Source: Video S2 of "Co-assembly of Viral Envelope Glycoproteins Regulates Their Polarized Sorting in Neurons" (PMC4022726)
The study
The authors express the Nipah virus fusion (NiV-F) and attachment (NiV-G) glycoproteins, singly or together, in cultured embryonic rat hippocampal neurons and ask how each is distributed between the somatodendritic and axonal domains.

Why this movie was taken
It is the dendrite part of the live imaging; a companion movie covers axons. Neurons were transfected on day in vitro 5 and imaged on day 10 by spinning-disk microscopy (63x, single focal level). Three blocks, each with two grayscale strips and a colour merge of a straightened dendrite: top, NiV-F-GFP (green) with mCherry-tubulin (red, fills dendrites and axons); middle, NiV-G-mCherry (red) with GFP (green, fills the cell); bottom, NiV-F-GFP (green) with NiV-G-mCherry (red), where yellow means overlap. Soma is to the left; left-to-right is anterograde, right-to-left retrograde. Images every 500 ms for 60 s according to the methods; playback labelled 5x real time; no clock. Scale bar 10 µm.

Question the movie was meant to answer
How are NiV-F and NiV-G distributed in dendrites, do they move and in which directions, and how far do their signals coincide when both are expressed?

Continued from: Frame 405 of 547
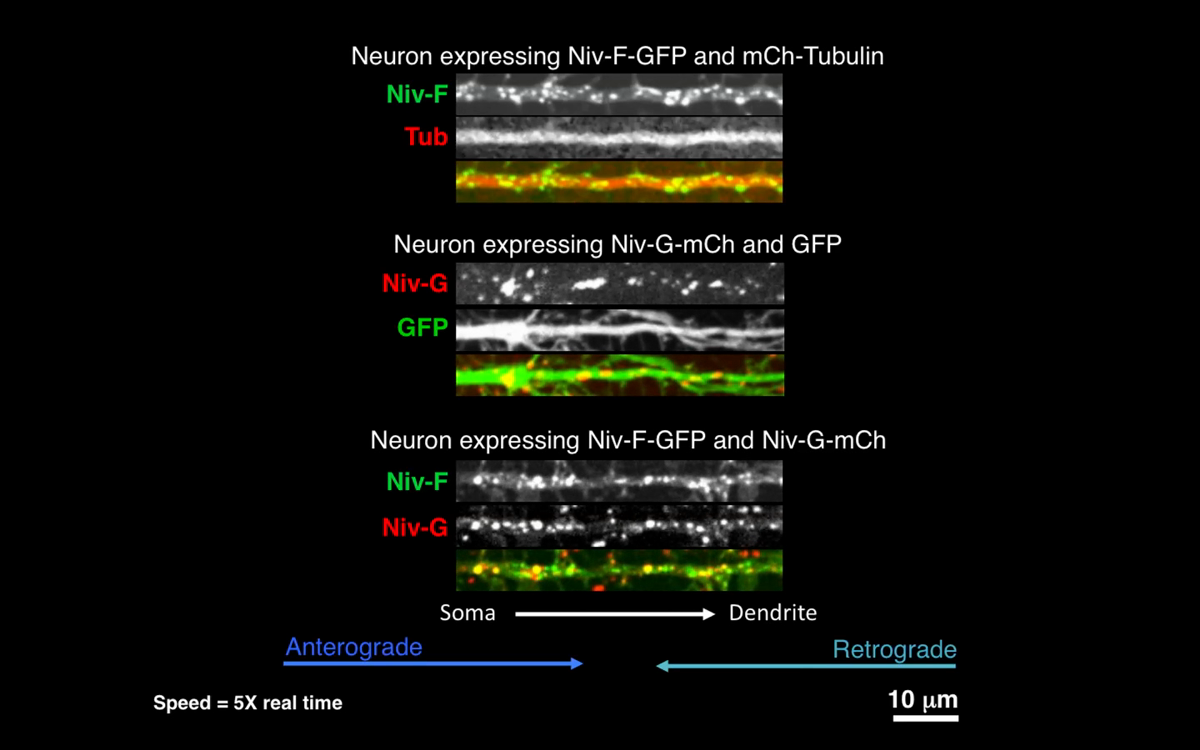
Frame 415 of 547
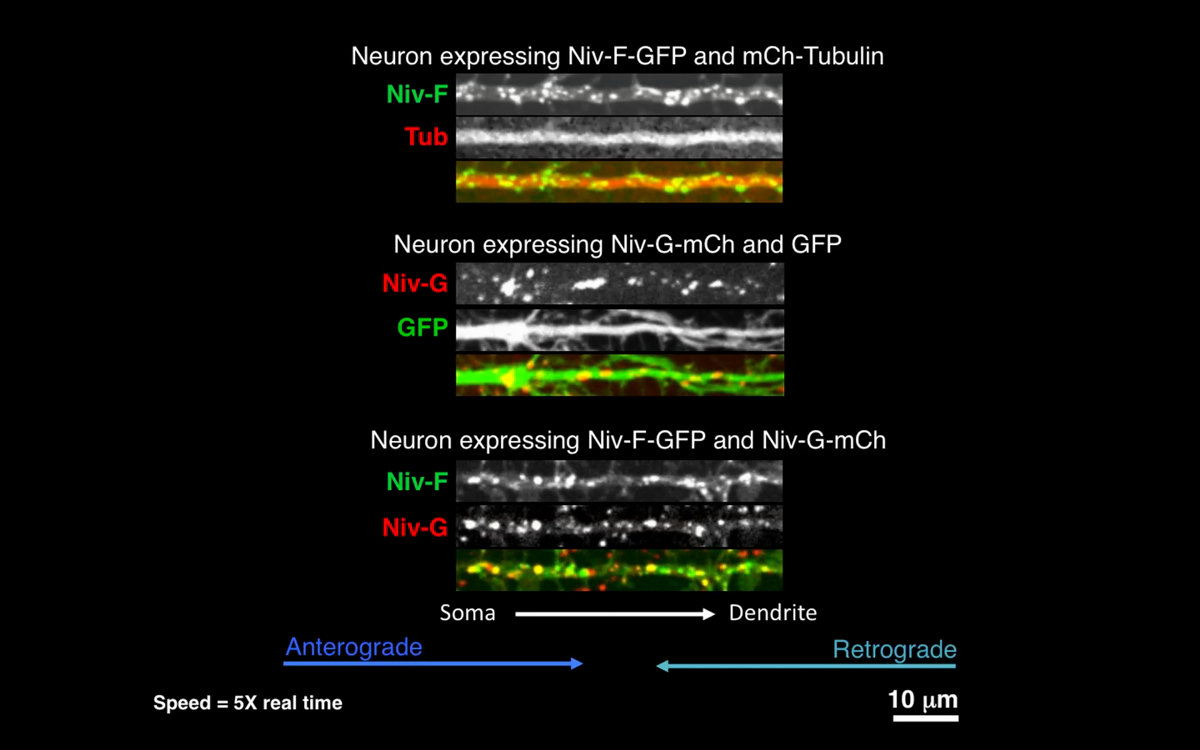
F and G again move outward together, so shared transport runs both ways in this dendrite. At the distal edge of the proximal group, a carrier with both proteins jumps about 3 µm into the sparse central shaft in little more than a second, at 2 µm/s or faster, and pauses there still double-labelled. G appears about 1 µm ahead of F in mid-run, as expected for a fast carrier whose two proteins are imaged in succession. A kinesin, or dynein on a minus-end-out microtubule, would fit. Its neighbours are crowded, so I rate this as probable.

Nearest the soma, a compartment carrying G with some F starts to leave toward the cell body, drawing away from an F-rich one that stays. G-bearing puncta close by briefly crowd into an elongated body, then stand apart again, which passing vesicles or transient contact would explain better than lasting fusion. The large double-labelled compartment in the proximal group stays put, as does the one beyond the sparse stretch that had just stepped inward, so the shaft is not drifting. A large G-only body beside the shaft shrinks to a small spot, perhaps by moving out of focus, and may not belong to this dendrite.

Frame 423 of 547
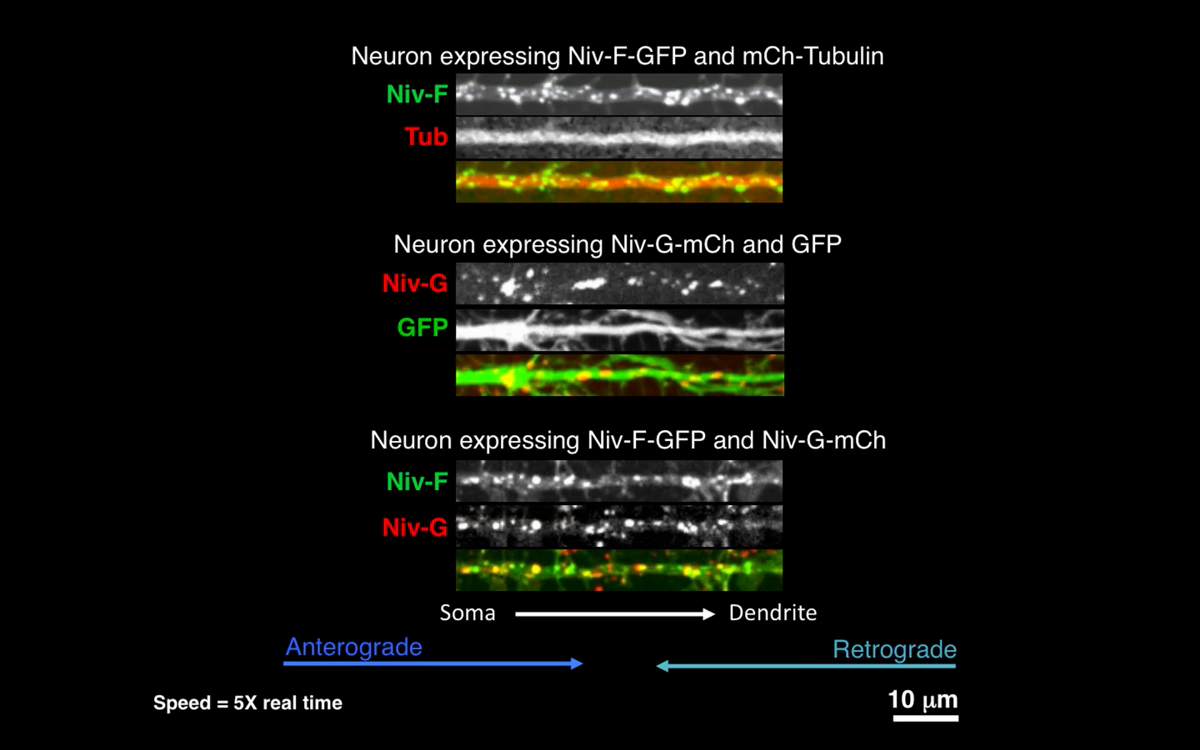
The shared compartment that had paused beyond the sparse stretch sets off toward the soma again, adding support for joint inward transport. It barely moves at first, then F and G advance together by about 2 µm, near 1 µm/s. G looks slightly ahead because the separate G strip runs about a second ahead of F, but the two stay together where they are overlaid, so one carrier with both proteins is the simplest reading.

Nearest the soma, the compartment leaving for the cell body also keeps moving inward, with G and some F, while an F-rich one stays behind. Two carriers therefore travel inward at once in separate parts of the dendrite. Farther out, scattered F and G draw into a compact shared cluster slightly nearer the soma, much as the earlier group assembled.

Sharing stays incomplete. Several bright G puncta lie in or beside the sparse central shaft where F is weak, suggesting G-rich carriers that travel or pause without much F. The big double-labelled compartment in the proximal group holds its place, so these are cargo movements rather than shaft drift.

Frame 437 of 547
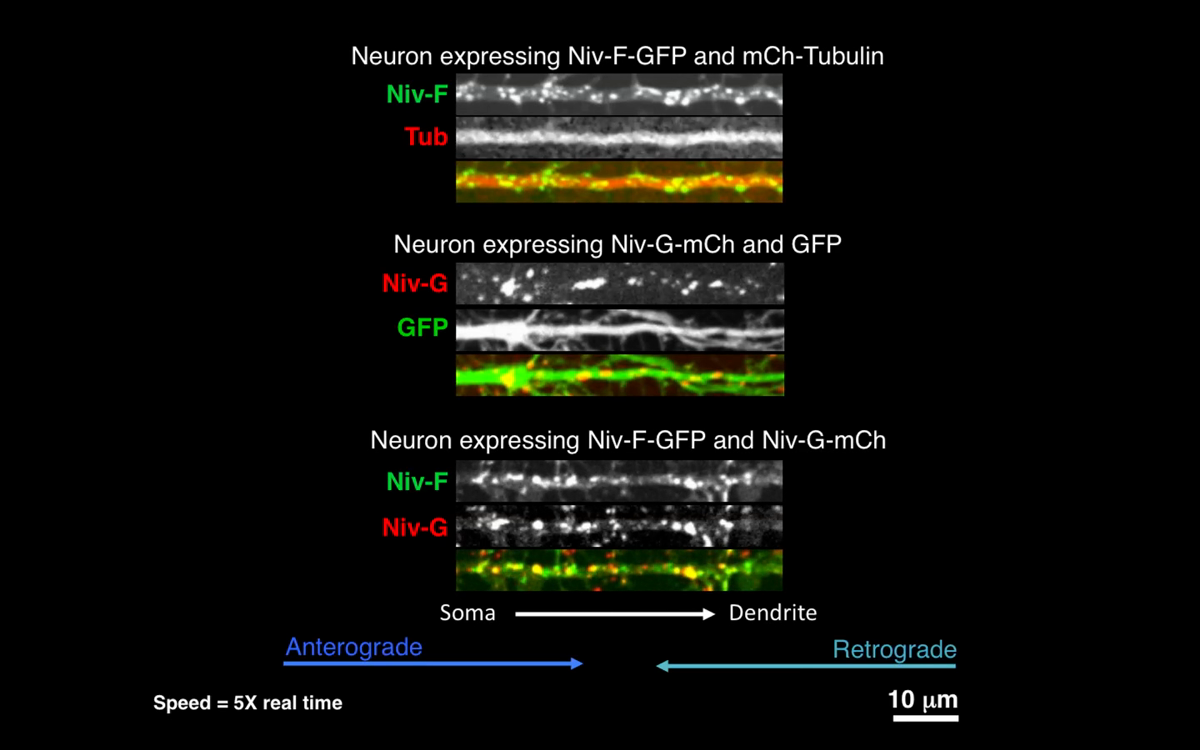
The shared compartment crosses the sparse central shaft toward the soma, the clearest joint run so far. It is the one that had just set off inward, and it carries F and G throughout, their centres staying together. It covers about 7 µm in some 5 s, reaching around 2 µm/s in mid-shaft before slowing as it nears the proximal group. Its changing pace fits motors that pull strongly on clear track and meet more drag near crowded compartments; dynein is the obvious candidate, with an inward-walking kinesin possible. The large double-labelled compartment in the proximal group stays put, so the cargo is being hauled along a still dendrite.

The carrier nearest the soma reaches the inner end of the imaged stretch, so inward cargo is leaving this part of the dendrite too. Farther out, the shared cluster loosens into several puncta, then closes into a bright body carrying F and G. That repeats the gathering seen before at this station, though overlap cannot establish fusion. F also stands out along a nearby side process with a few G spots, perhaps through a focus change.

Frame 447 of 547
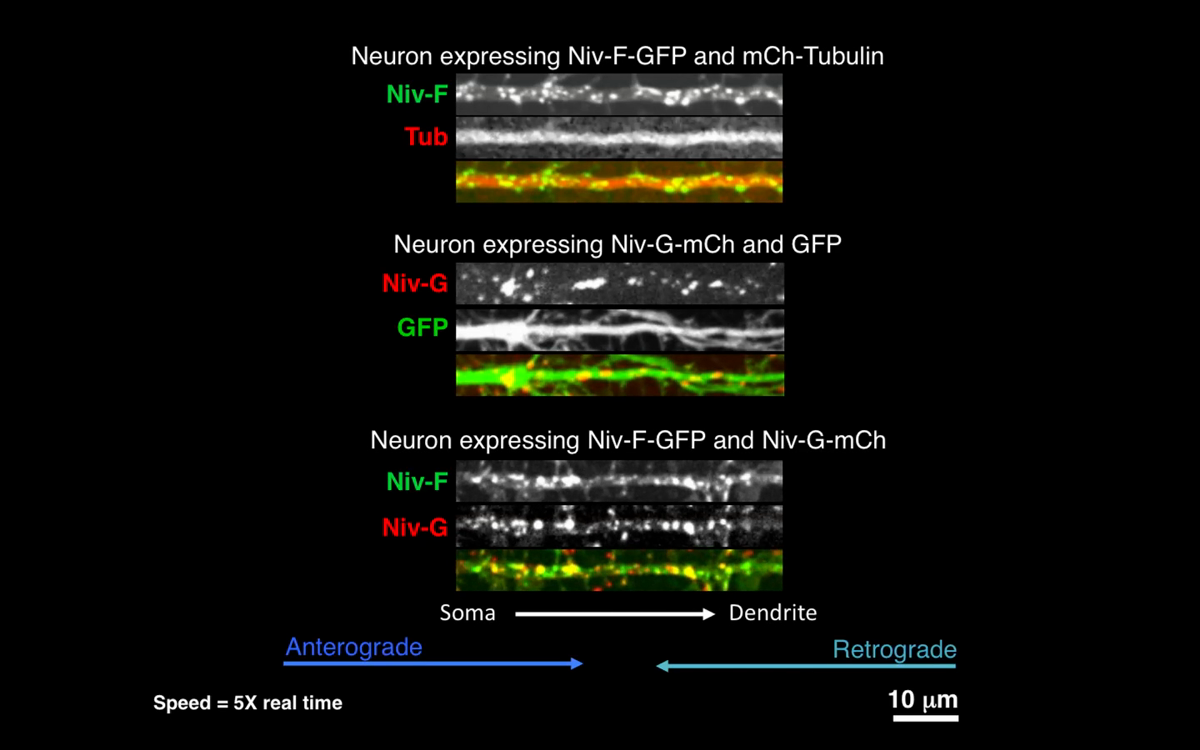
The shared carrier reaches the proximal group, still carrying F and G together. It covers the last 3 µm or so at about 1 µm/s and comes to rest against an F-rich compartment there, where the two look like one large body rich in both proteins. Since it first left the mid-to-distal group it has moved some 15 µm toward the soma in about 17 s, including one long pause. The F-rich compartments at this stop were there before it arrived, so the crowding need not mean fusion; touching vesicles would look the same. The large double-labelled compartment just proximal to it stays put, again arguing for motor-driven cargo rather than shaft drift.

Behind it, the central shaft now holds small F and G puncta, several containing both. The compact shared body farther out also loosens, leaving a bright compartment with smaller ones on its soma side, so it may be supplying some of these carriers; none can be traced from it. G fades from the adjoining side process while F remains, through either transport or a focus change.

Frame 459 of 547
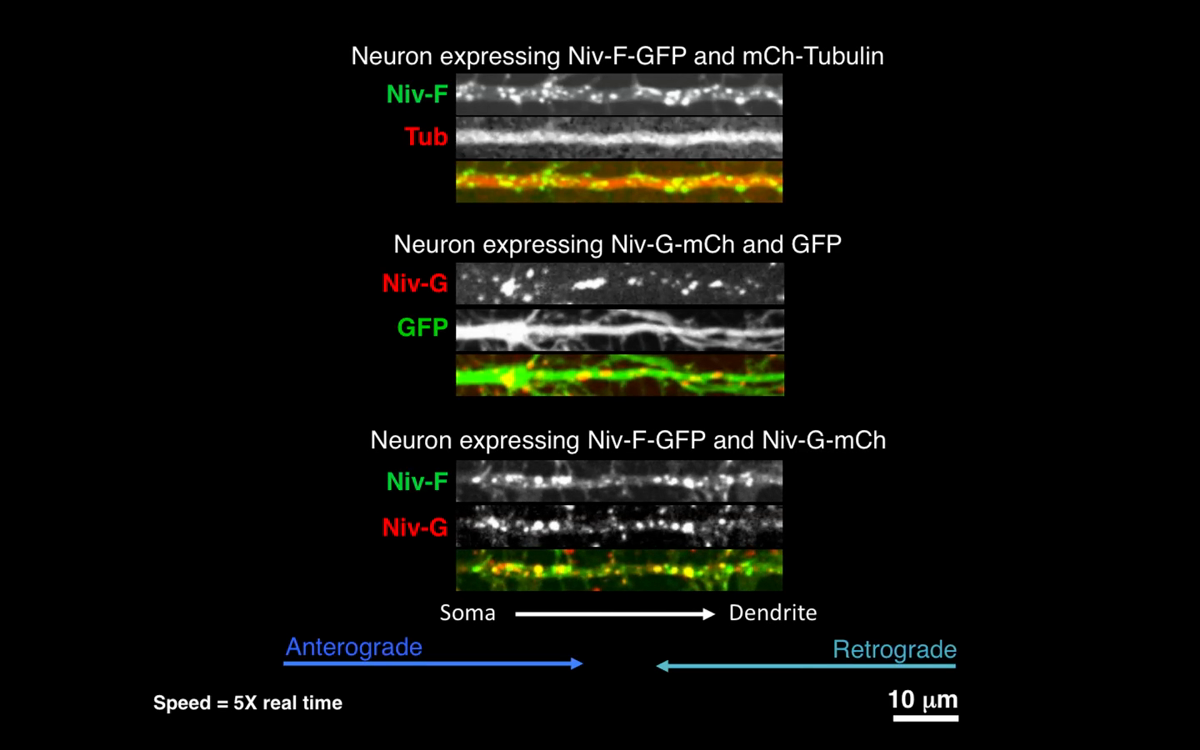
The shared compartment that reached the proximal group had only paused there. It holds its place for most of the interval, then in the last second or so moves about 1.5 µm closer to the soma, passing into the space before the large double-labelled compartment, which still does not move. F and G shift together where they are overlaid. The F that remains at the old position belongs, most simply, to F-rich compartments that were there before the carrier came, so this need not be a splitting of the two proteins. At 1 µm/s or faster, the stop-and-go pattern fits dynein or an inward-walking kinesin.

The central shaft, recently refilled, loses most of its bright F puncta again, while F and G remain concentrated in the group beyond it, whose brightest shared compartment keeps its position. The small carriers there were therefore probably passing through, although none can be traced out. Closest to the soma, G puncta briefly crowd and rearrange among F spots, as before.

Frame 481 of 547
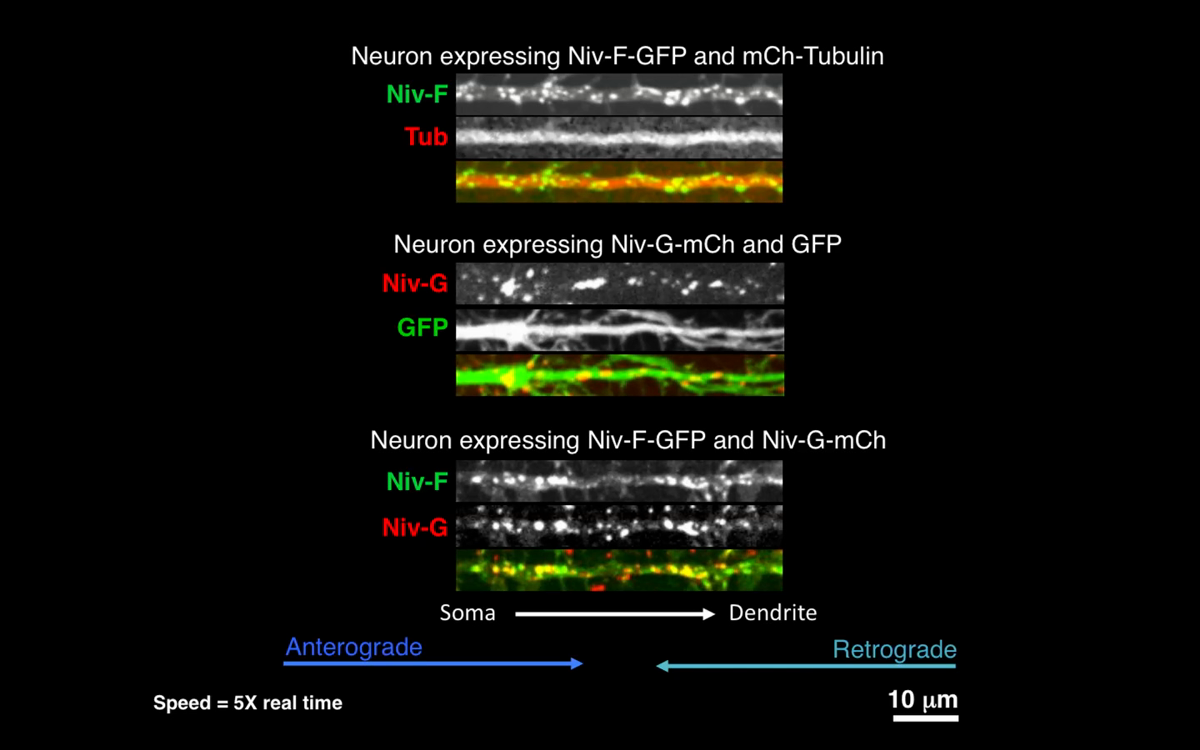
The shared carrier meets the large stationary compartment in the proximal group and leaves again, so their contact is transient rather than a lasting fusion. It completes its run of about 20 µm by closing up against that compartment, where the two look like one body. It then shows briefly as a separate body on the soma side, crowds back, and reappears on the distal side about 2 µm out. If this is the same cargo throughout, it has passed the stationary compartment and reversed outward, which supports bidirectional movement. A kinesin and dynein on the same vesicle could produce such reversals without any regulator, as in a reconstituted system [PMC10662051]; one motor switching between oppositely oriented microtubules could too, and exchange with a neighbouring vesicle remains possible.

The moving body carries F as well as G at each stop. A pair of F-rich compartments just distal to it stays in place, G-poor once the carrier has passed, so sharing is still partial. The central shaft again carries G puncta with little F, some probably in side processes. In the group beyond, the brightest shared compartment holds its place while another G-bright spot gathers near it, again mixing stationary and mobile pools.

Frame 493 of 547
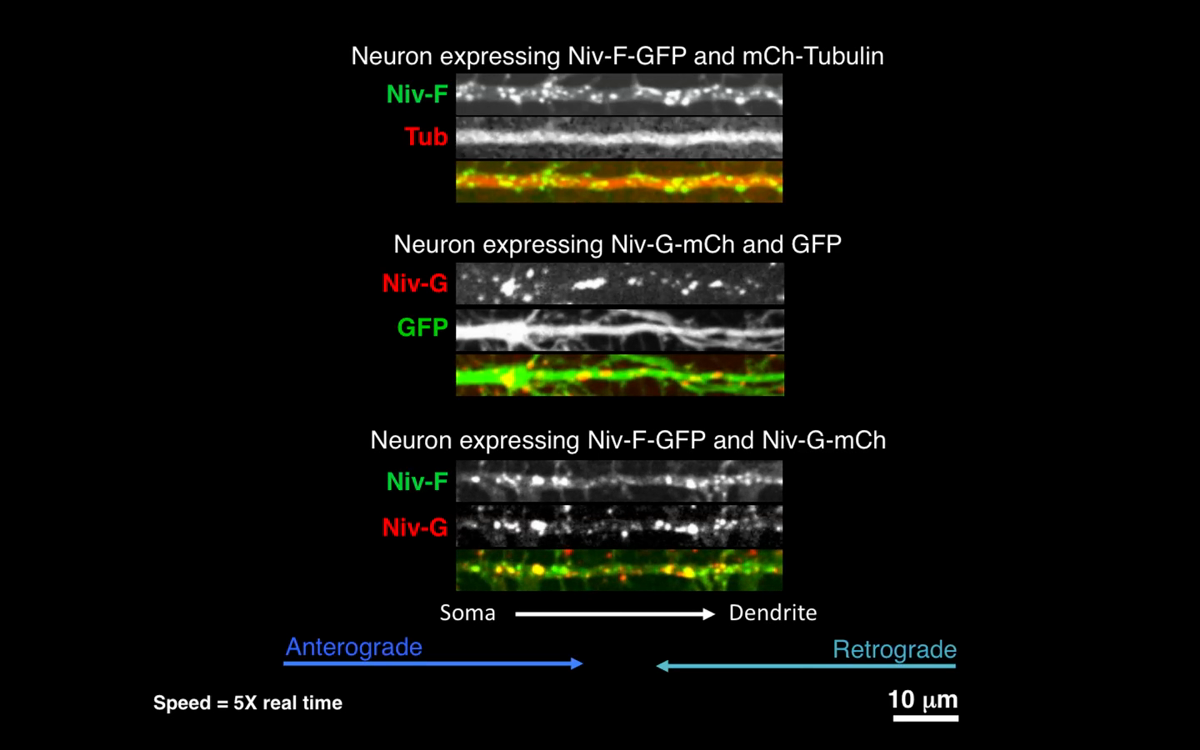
The shared carrier shuttles: it runs outward as far as the F-rich pair and then snaps back to the large stationary compartment, so it repeatedly visits two neighbouring stations. The outward end lies about 3 µm beyond the stationary compartment, and the return takes only a second or so. After it the compartment looks wider and brighter in both F and G and stays that way, so both proteins came back. Opposing motors on one vesicle, or motor switching between oppositely oriented microtubules, could produce this, though exchange among crowded vesicles remains possible. The F puncta at the distal stop stay with little G, just as they were before the carrier arrived, so they are better read as separate F-rich compartments than as F left behind.

In the group beyond the sparse central shaft, the brightest shared compartment again holds its place. The G gathered on its soma side stretches out and resolves into two spots about 1 µm apart. That could be a G-rich carrier separating from a shared pool, or two adjacent vesicles moving apart; because the F and G strips are slightly out of step, it does not show that F stayed behind.

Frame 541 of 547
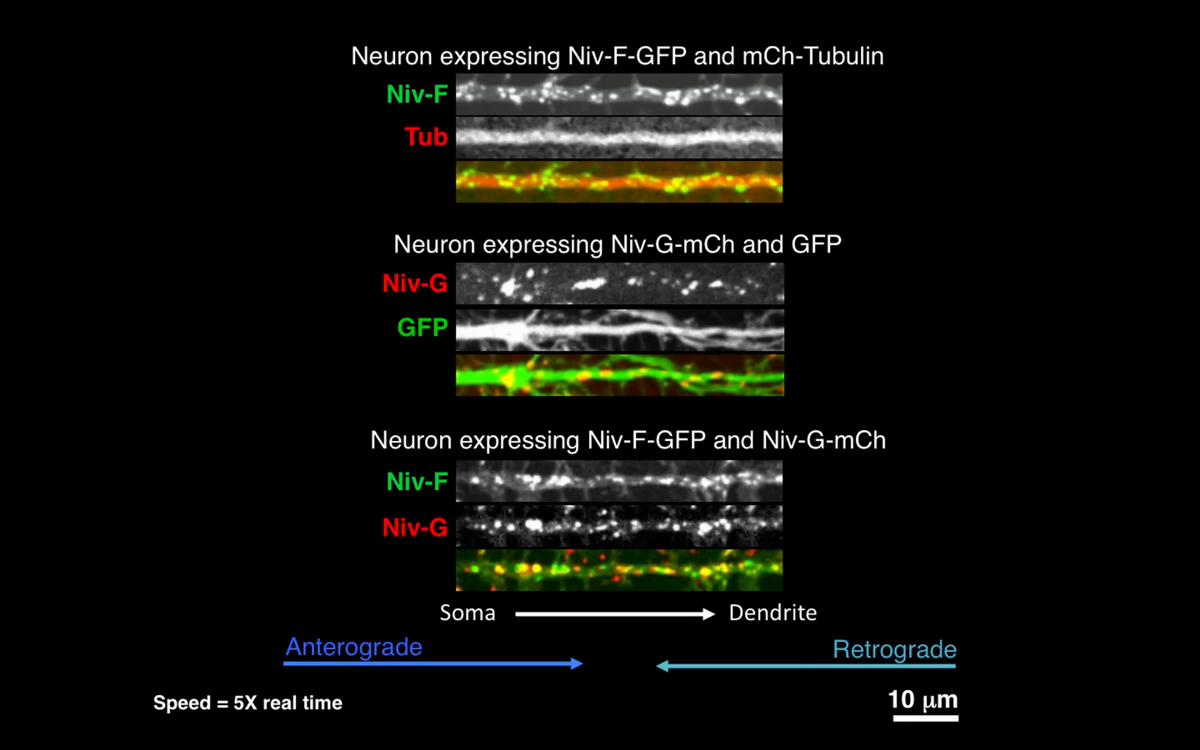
Two shared compartments now move at different speeds, and both carry F and G together. Beyond the central shaft, the bright compartment that had long held its place creeps outward by about 2.5 µm over the first two thirds of the interval, then stops. At roughly 0.25 µm/s it is much slower than the earlier runs, perhaps because motors pull against tethers or opposing motors.

In the proximal group, one of the two touching bodies leaves the other toward the soma, about 3 µm at near 1 µm/s. It waits there for 6 to 7 s, clearly double-labelled, then turns back outward toward its partner. The partner hardly shifts meanwhile, arguing against drift of the dendrite. This repeated contact and parting favours two distinct compartments over lasting fusion. The F-rich pair just distal to them stays in place with little G, so separate pools persist only micrometres apart. The central shaft refills with F and G puncta, some shared.

Overall, F and G each enter dendrites and move without the other. Together they share many, but not all, compartments, and shared carriers travel both ways.

